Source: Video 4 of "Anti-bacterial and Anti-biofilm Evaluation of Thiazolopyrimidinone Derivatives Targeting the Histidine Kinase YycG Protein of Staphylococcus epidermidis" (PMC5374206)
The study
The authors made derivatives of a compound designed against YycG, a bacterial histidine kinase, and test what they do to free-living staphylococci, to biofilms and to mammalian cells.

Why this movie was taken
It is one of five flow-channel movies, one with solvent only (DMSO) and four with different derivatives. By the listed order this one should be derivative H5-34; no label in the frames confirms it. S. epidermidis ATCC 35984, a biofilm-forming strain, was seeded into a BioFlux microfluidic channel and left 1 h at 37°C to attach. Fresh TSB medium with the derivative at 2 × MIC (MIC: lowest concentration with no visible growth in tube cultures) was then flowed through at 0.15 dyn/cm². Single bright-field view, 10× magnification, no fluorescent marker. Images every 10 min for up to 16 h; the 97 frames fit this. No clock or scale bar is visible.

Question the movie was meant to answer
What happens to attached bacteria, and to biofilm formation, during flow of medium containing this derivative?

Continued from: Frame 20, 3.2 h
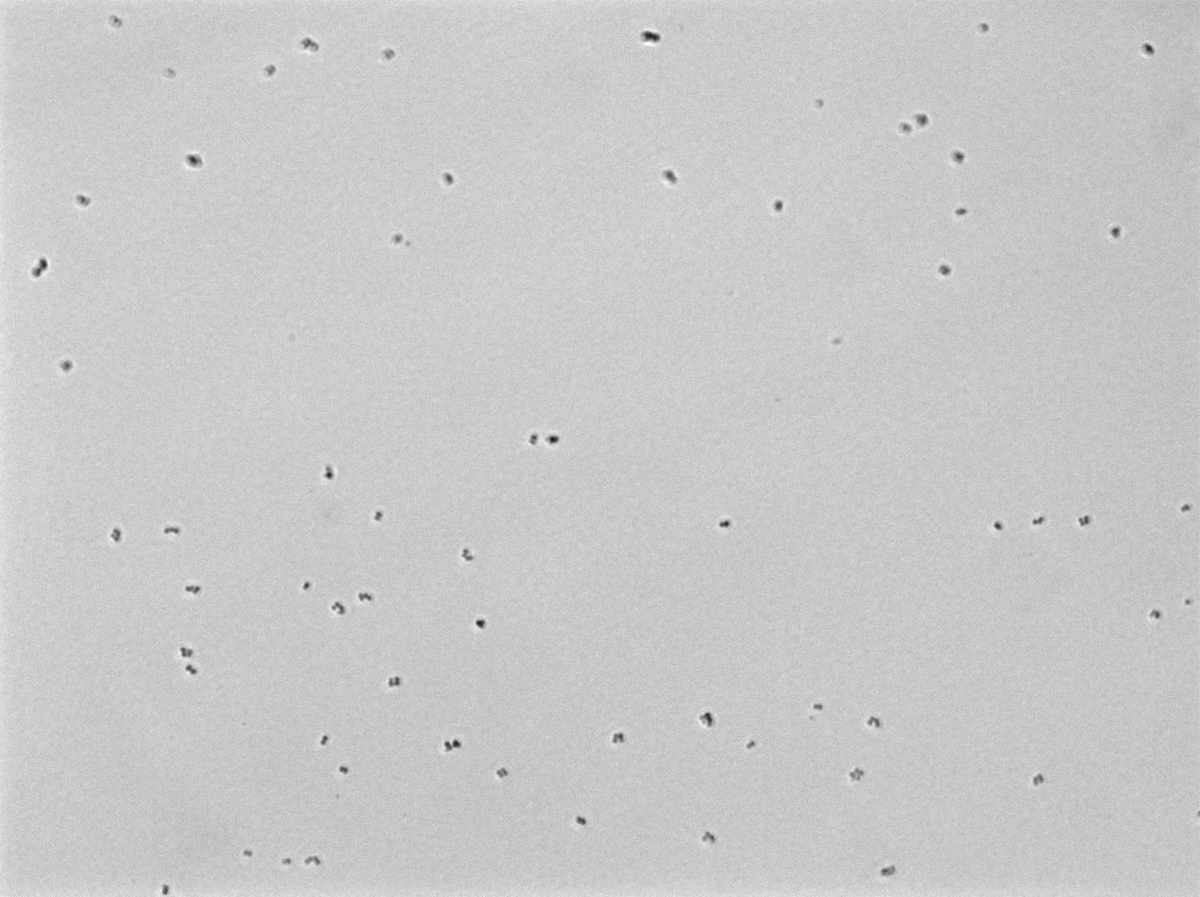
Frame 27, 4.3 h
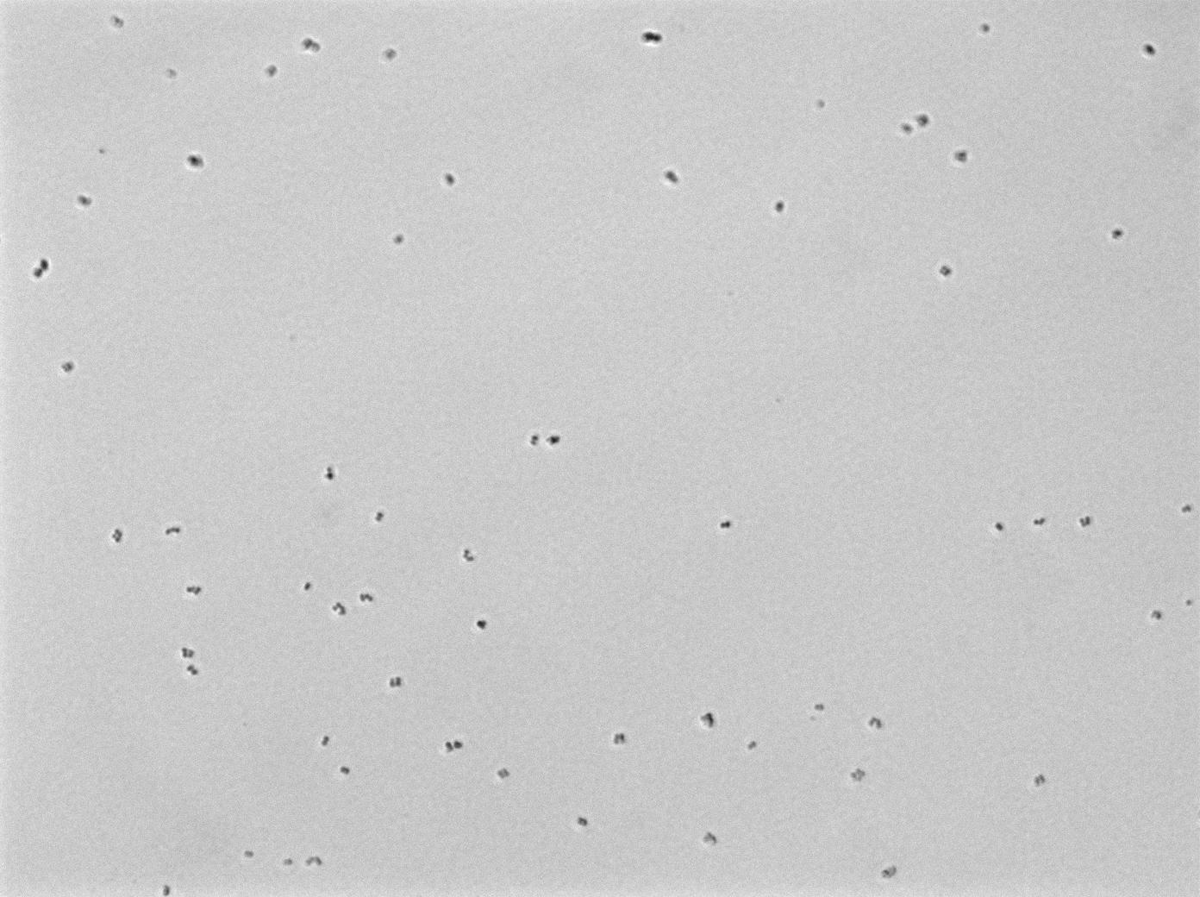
The founders remain largely anchored and arrested, while newly arriving cocci fail to secure a hold. One faint, small founder at right of centre, attached for more than three hours, left within the first ten minutes and its site stayed bare, so slow detachment has not entirely ended. The others kept their sites and none clearly gained cells, so more than four hours of fresh medium have produced no visible step toward biofilm.

The small group that had landed between two founders at upper right was also gone within ten minutes, as were two fainter arrivals. A dark coccus or pair that later touched down on bare surface near mid-field was swept off before the next frame; a speck has just appeared at upper left. The founders had an hour to attach, whereas these arrivals meet shear at once, which probably explains the difference without any drug effect on adhesins.

The founder just above that lost group became broader between 3.7 and 4.0 h and stayed so, but its total contrast did not rise, so tilting or rearrangement of the same cells fits better than a division. Cell contrast still shows no widespread lysis.

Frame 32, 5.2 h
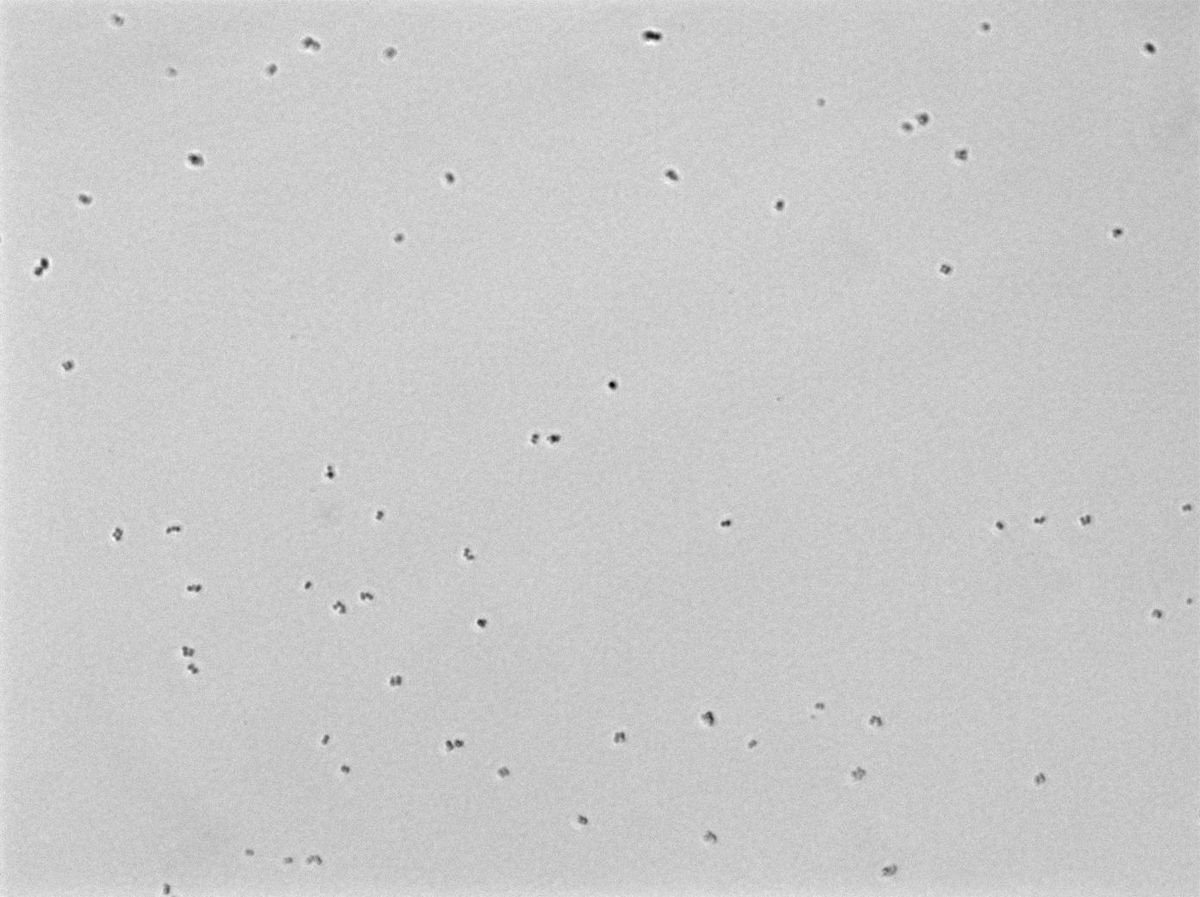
The founder population stays fully arrested: every remaining group kept its site, outline and cell contrast over this hour, without even the small pivots or shedding seen earlier. The surface bonds and the joints between daughters are therefore both holding, while more than five hours of rich medium have yielded no clear gain in cells.

Arrest without visible lysis would suit YycG inhibition. In *S. aureus*, the equivalent system (WalKR) controls most wall hydrolases, and depleting it stops growth, thickens the wall and impairs daughter separation (PMC3046168). In *S. epidermidis*, silencing *yycF* makes cells resist induced autolysis (PMC5405149). Low autolysin activity could help keep daughters joined here, but an arrested cell has little wall to split anyway, so the intact clusters do not identify the target or show whether the cells are alive.

Arrivals remain rare. The speck at upper left was gone within ten minutes, again without lasting attachment. A compact, dark coccus or small clump has just landed on bare surface above the central pair of founders. It appeared at full size between frames, so it came with the flow rather than by growth, and its hold is untested.

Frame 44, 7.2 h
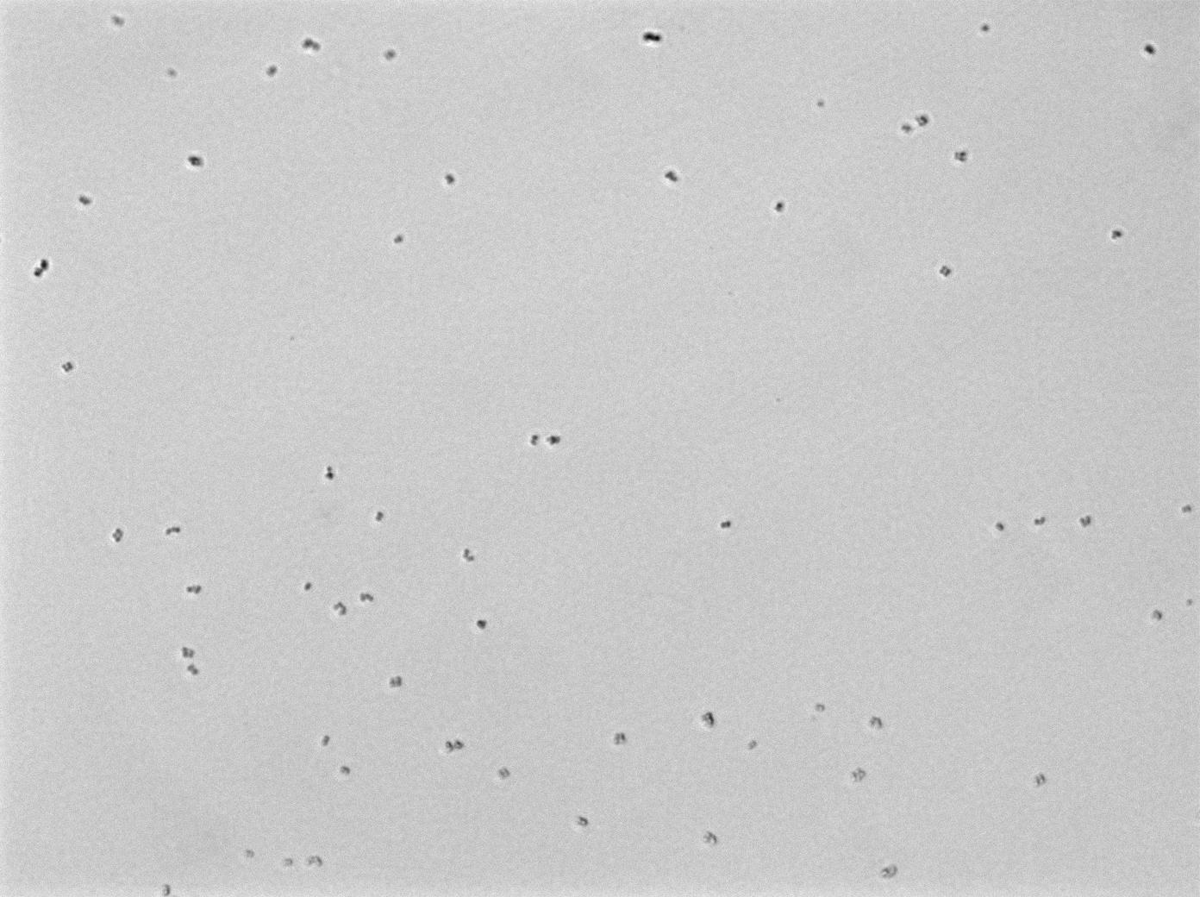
The arrest is now uniform as well as long-lasting: all of the roughly 60 founder groups kept their sites over these two hours, and none gained cells. At the roughly hourly doubling of cocci in the solvent-only movie, a single founder that escaped inhibition for even these two hours should have become a visibly larger cluster. The absence of any such cluster argues against a tolerant minority among these founders resuming growth so far, and fits inhibition across the whole attached population, though dead cells would look the same.

The dark coccus or small clump above the central pair was swept off within ten minutes, and a speck that later touched down at upper left was also gone by the next look. The founders therefore recruit no lasting neighbours, so biofilm is being built neither by division nor by capture.

Some cells toward the lower edge look paler and more hollow, but their outlines persist while those in the upper field sharpen, so a slight focus change explains this better than lysis.

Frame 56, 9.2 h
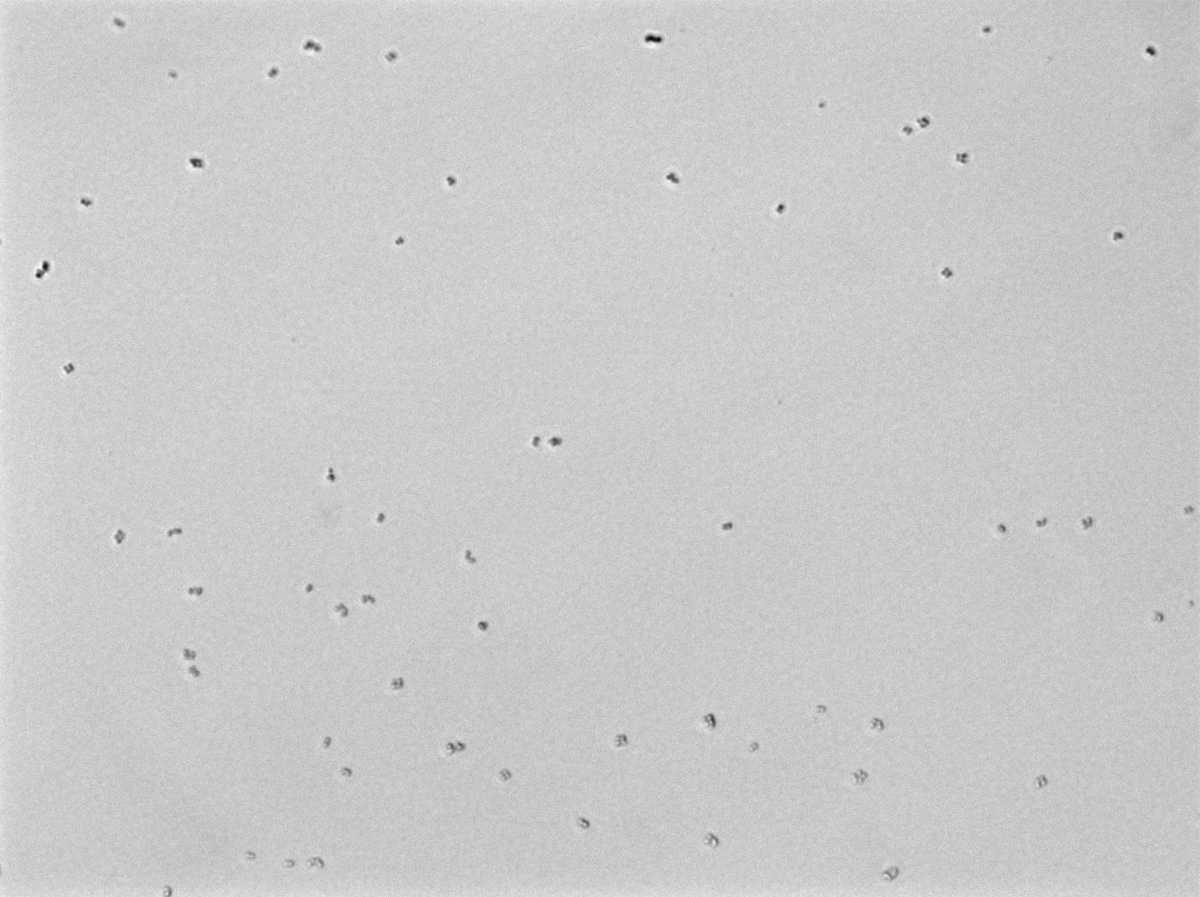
The attached population remains arrested: all the founder groups kept their sites and shapes through these two hours, and none gained cells, even after nine hours in rich medium. Continuous flow keeps replenishing the derivative, so the cells probably get no relief through its depletion. The lack of escape says little about resistance, since perhaps 150 to 200 founder cells are too few to be likely to include a rare mutant.

A faint single coccus or speck touched down below the dark compact founder left of centre at 7.8 h and was gone twenty minutes later, so capture from the flow still adds nothing. Another faint speck has just appeared at upper right, its hold untested.

Cells toward the lower edge still look pale and hollow, slightly more so than before. Their intact outlines and regional pattern favour focus drift, but slow leakage of contents cannot be excluded without a viability stain.

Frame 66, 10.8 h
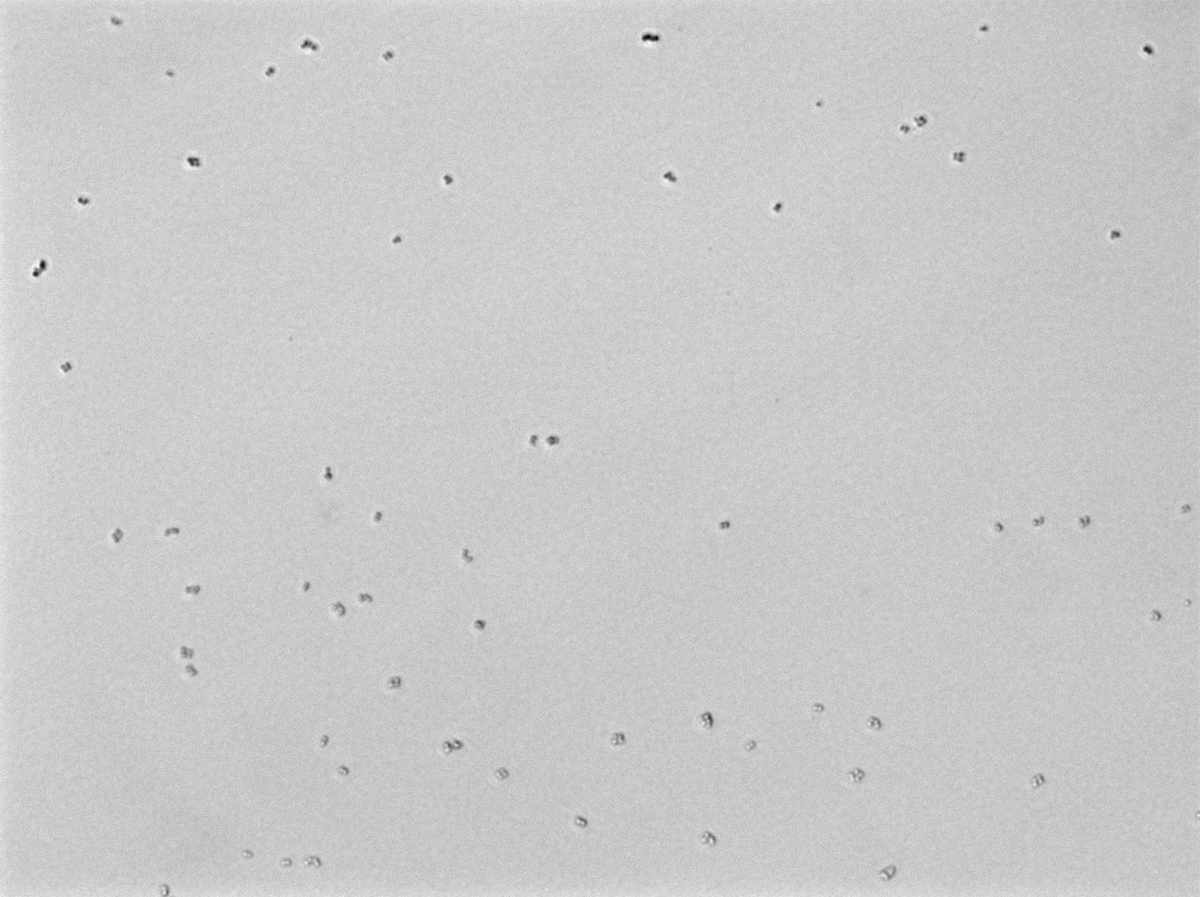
Arrest continues, but the anchored population has lost one long-held member. A compact group of about four cells at upper right, attached through more than nine hours of flow, was gone within the first twenty minutes and its site stayed bare. The abrupt loss of the whole group without a remnant favours detachment over lysis, which cannot be excluded between frames. Its surface contact probably failed before the joints between daughters did, either at random under steady shear or after gradual decay of adhesins in cells no longer renewing their walls.

Its neighbours and the other founders in view held their sites, so this is no general release, and none gained cells. The faint speck at upper right was also gone by the next look, and a pale object seen over bare surface at 10.3 h did not stay. With no division or lasting capture visible, a single detachment leaves slightly fewer attached cells, although viability remains unknown.

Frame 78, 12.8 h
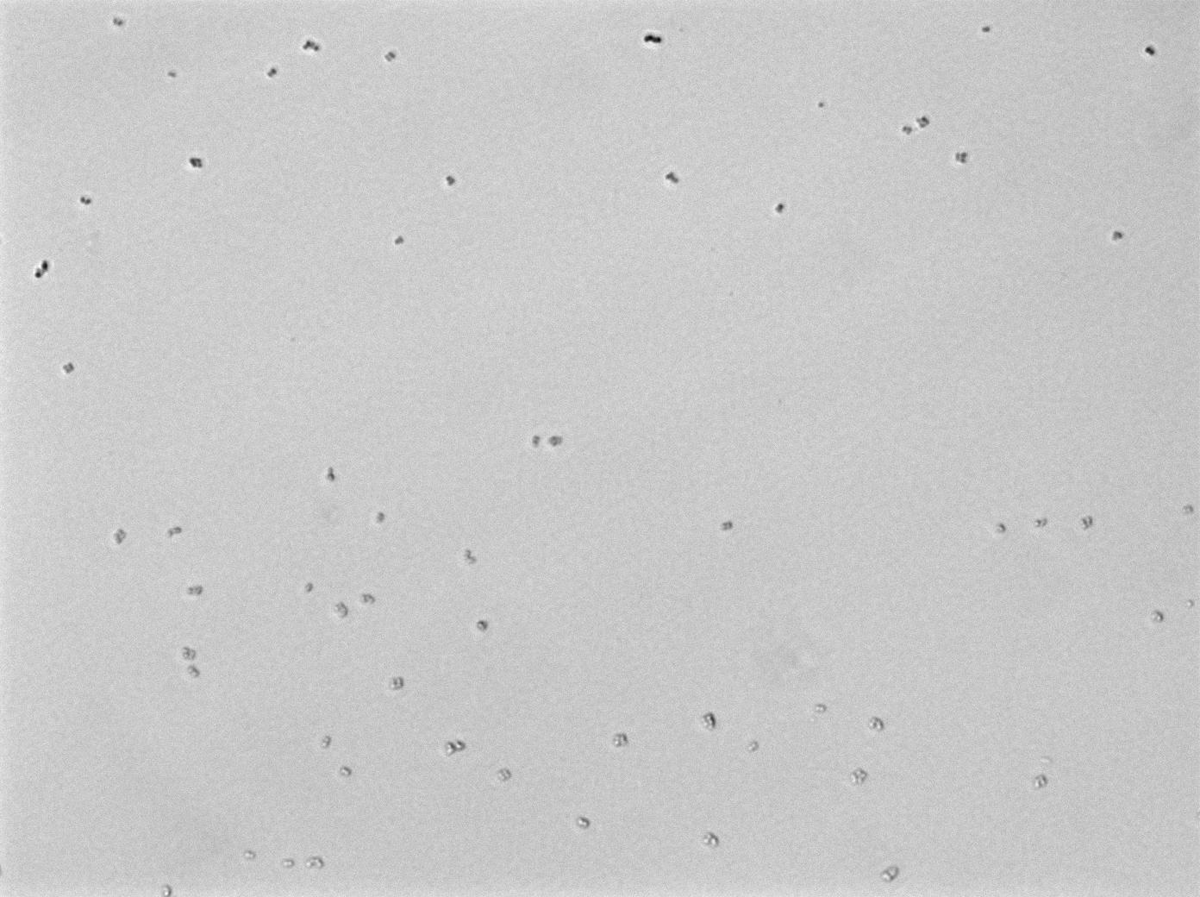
The attached cocci remain arrested and firmly held. Every founder group that stayed in view kept its site and general outline over these two hours, and none gained cells. The detachment after 9.2 h has therefore not led to a wider release, which favours chance failure of one contact over a general decay of adhesins. The joints between daughters are holding as well, since no cluster visibly broke up.

Nearly thirteen hours in rich medium without a microcolony among the founders points to their sustained inhibition or death. Cells toward the lower edge remain pale but have not clearly faded further or lost their outlines, so progressive lysis gains no support.

Material carried past or briefly touching down has become more frequent, about one object per frame against one in every two or three frames during the preceding six hours. More debris or more free cells upstream could cause this. A pale speck has just appeared beside a lower-right founder. That founder shows no obvious loss of cells, so the speck probably came with the flow, and its hold is untested.

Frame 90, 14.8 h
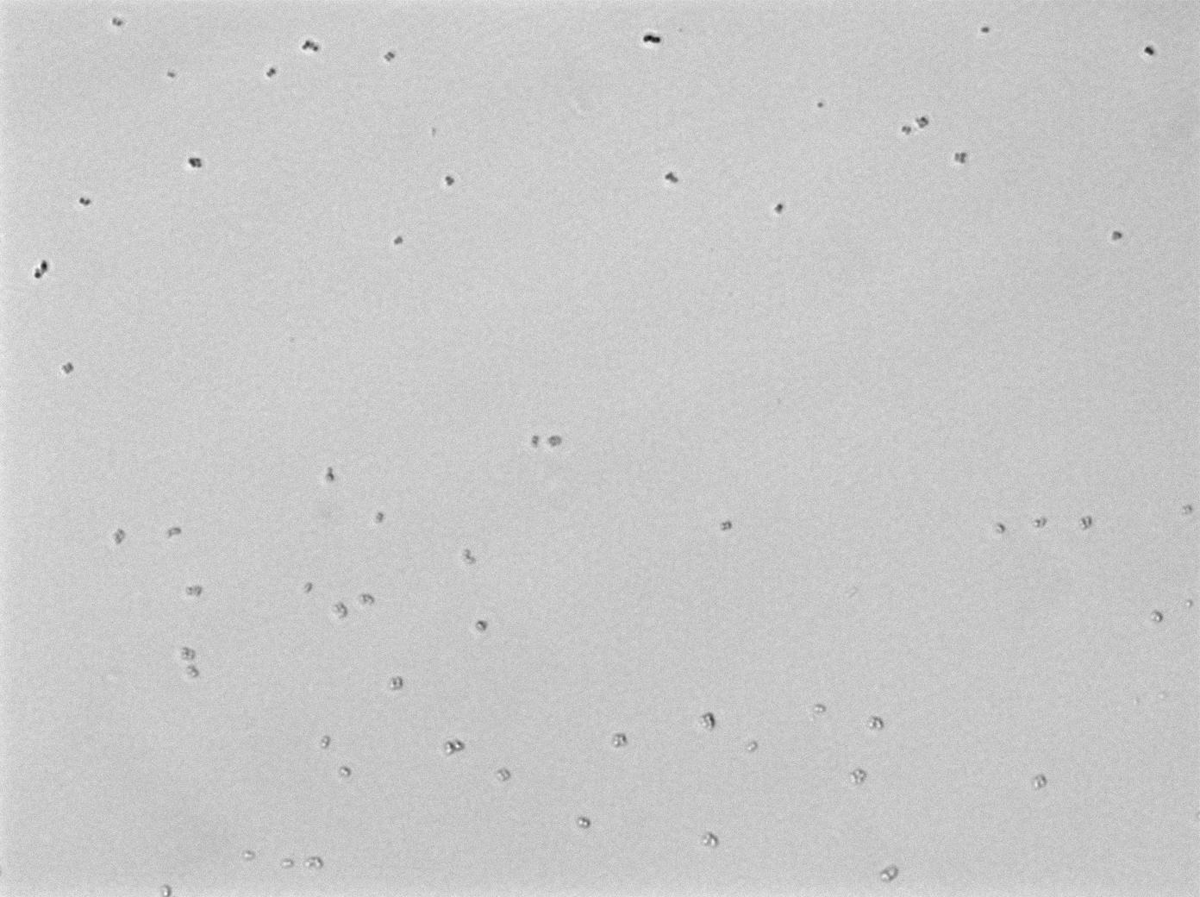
The founders remain arrested and anchored, but one new arrival probably did not share their arrest. Every founder group kept its site and general shape over these two hours, and none gained cells; at nearly fifteen hours, even a founder doubling only every five hours should have added cells visibly by now.

The pale speck beside the lower-right founder was gone within twenty minutes. Another pale body, farther right, landed at about 13.7 h and held nearly the same place for over an hour. It lengthened by 14.0 h, was two separate bodies at 14.3 h, one again at 14.5 h, and after lengthening once more is now two. That sequence is what an attached coccus makes when it divides and its daughter is carried off by flow, and similar pale bodies multiply into clusters late in another derivative's movie. Two chance landings of cells or debris remain possible.

If it is division, some cells in the channel have escaped inhibition, either because they are more tolerant or because the derivative's activity has fallen. The founders' failure to restart beside it would then mean deep arrest or death. Their cell outlines persist, so late, widespread lysis gains no support.

